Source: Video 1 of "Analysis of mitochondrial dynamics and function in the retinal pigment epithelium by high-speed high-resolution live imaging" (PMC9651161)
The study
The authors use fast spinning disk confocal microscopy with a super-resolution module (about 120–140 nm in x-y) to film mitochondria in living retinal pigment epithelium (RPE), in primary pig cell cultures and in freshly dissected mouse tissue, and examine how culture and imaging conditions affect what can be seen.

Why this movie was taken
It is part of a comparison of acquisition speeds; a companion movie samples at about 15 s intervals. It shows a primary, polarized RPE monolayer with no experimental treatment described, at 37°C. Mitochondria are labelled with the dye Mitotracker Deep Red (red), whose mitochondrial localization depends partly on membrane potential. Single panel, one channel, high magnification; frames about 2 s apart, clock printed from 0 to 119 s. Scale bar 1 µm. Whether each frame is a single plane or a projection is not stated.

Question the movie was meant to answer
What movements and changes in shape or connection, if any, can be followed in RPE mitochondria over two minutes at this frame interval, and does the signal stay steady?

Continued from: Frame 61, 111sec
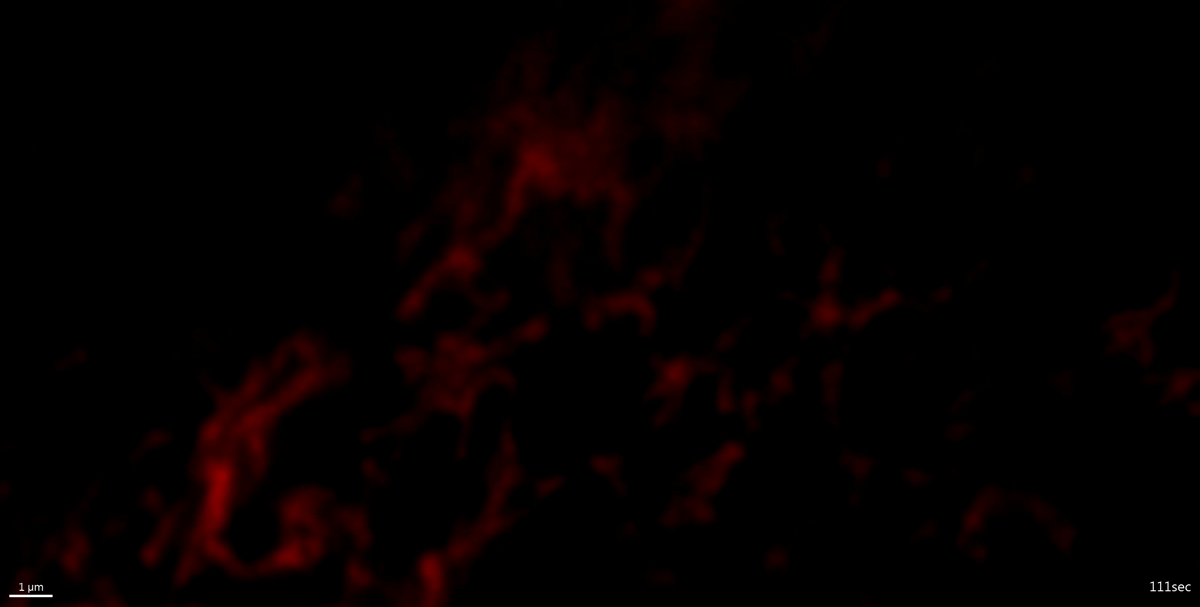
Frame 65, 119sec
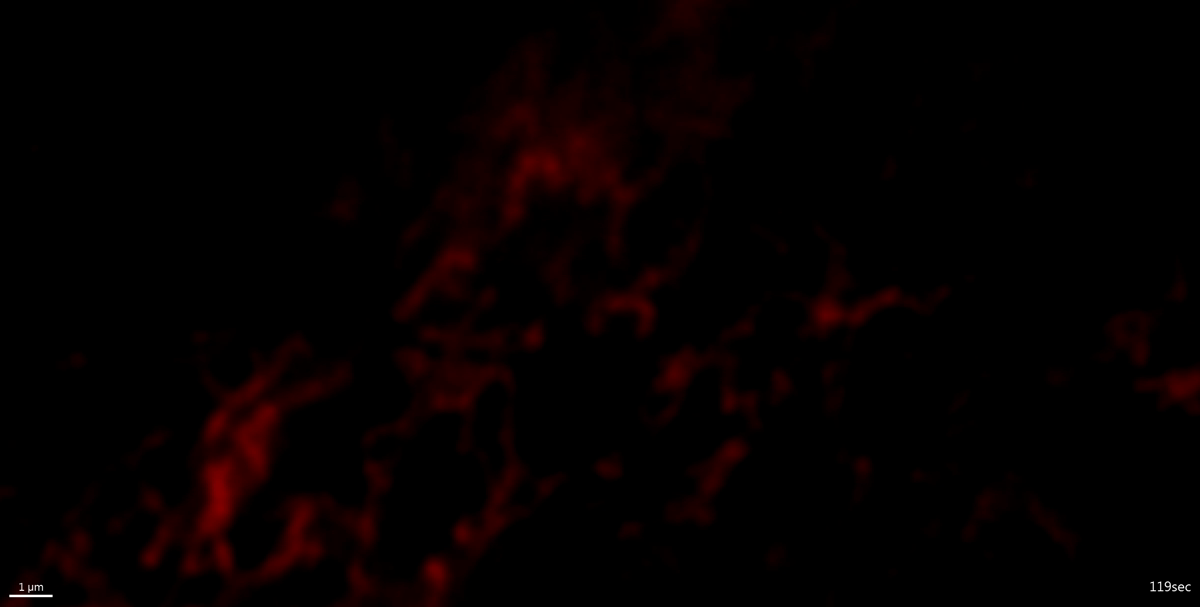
The knotted junction is spreading into a looser lattice and exchanging contacts once more. The thick tip of its sideways limb becomes a nearly separate bead by 113 s, after which a thin strand extends back toward it. Because this tip joined the limb only at 104–106 s, release of a brief contact is at least as likely as division at a narrow neck, and the neck could also have left focus. By 119 s the junction's core resolves into thin strands, its side arm again reaches the tubule below, and its lower process meets or nearly meets the mitochondria beneath, probably because motors are pulling a flexible network in several directions.

The bright bundle's looped end opens into two prongs by 115 s, suggesting touching tips rather than a firm join. The star-shaped core's neighbouring limb thickens at their meeting point and lengthens into a thread, making a join more plausible again. The peripheral arch loses its crown and fades, by splitting or defocus. The fine process never achieves a lasting bridge, while persistent Mitotracker in the bundle, about two thirds of its starting level at its brightest, argues against abrupt depolarization.

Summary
RPE mitochondria here behave as a loosely anchored network whose flexible arms repeatedly test contacts. In other cells, motors and ER pull tubules along microtubules, mitofusins and OPA1 fuse them, and DRP1 divides them; none is labelled here. Dense bundles, the knotted junction and the star-shaped core broadly keep their places for 119 s while their edges remodel within seconds. A fine process bridges a gap of about 1 µm by a thin thread at 5–7 s, parts by 9 s, and bridges it again for about one frame at 47 s. The mesh swaps links at 18–31 s. A stout bridge becomes distinct near 38 s, thins to a dim neck at 64–67 s, fills in at 69–71 s and thins again by 78 s; a faint contact to a descending tubule then fluctuates to the end, and that tubule gains a second partner at 106 s. A chain seen at 82 s rearranges into a zigzag at 86 s, and this contact lasts to 119 s. By 119 s the junction has loosened into a lattice of thin strands. Most links reverse quickly, which fits pulling, contact and release, though rapid fission–fusion cycles remain possible, since fusions undone within a minute are known in other cells [PMC3359327]. Mitotracker dims gradually, without abrupt depolarization.

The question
Partly answered. Sampling every 2 s lets us follow extension and retraction (0–9 s), bending and link exchange (18–31 s), bridge thinning and return (53–78 s), and partner exchange with one lasting contact (84–119 s). Several contacts take only one to three frames, such as the thread at 5–7 s and at 47 s, so 15 s sampling could miss them. Fusion and division are not established: no mixing of contents is measured, and tubules can overlap or leave focus. The signal is not steady. Between 0 and 119 s total Mitotracker falls by about 47%, with no abrupt step, and many faint peripheral mitochondria fade, while the bright bundle stays traceable. The companion movie, lasting the same two minutes but with nine frames, shows no such decline, so bleaching by repeated exposure is the likeliest main cause. It is a different field, however, and focus drift, dye loss or mild depolarization could contribute.

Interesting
First, the star-shaped core stays put while its arms lengthen, shorten and change apparent partners (0, 53, 97, 119 s). It may be tethered, perhaps to ER, cytoskeleton or plasma membrane; some RPE mitochondria are tethered to the basal membrane [PMC11240580]. Confidence in its persistence is high, in tethering low. Label ER, microtubules and plasma membrane, then depolymerize microtubules and track core and arms.

Second, mitochondria continue to border the rounded unlabelled space below the junction as their links change, and from about 60 s a tubule curves around a smaller space, roughly 1 µm wide, beside the bright bundle. Pigment granules or other organelles may shape the network; RPE mitochondria do contact melanosomes and phagosomes [PMC11240580]. Confidence in the spaces is moderate, in their contents low. Add brightfield and lysosome labels in fast z-stacks.

Third, a smooth rod becomes lumpy by 38–42 s without clear division, and a small bead joins a limb at 104–106 s, then nearly separates at 113 s. Local constriction could precede division or reverse; repetitive, reversible beading of the inner compartment is known in neurons and other cells [PMC5472732]. Confidence is low because of focus. Image DRP1, ER and a photoactivatable matrix marker in three dimensions, with DRP1 inhibited or depleted.

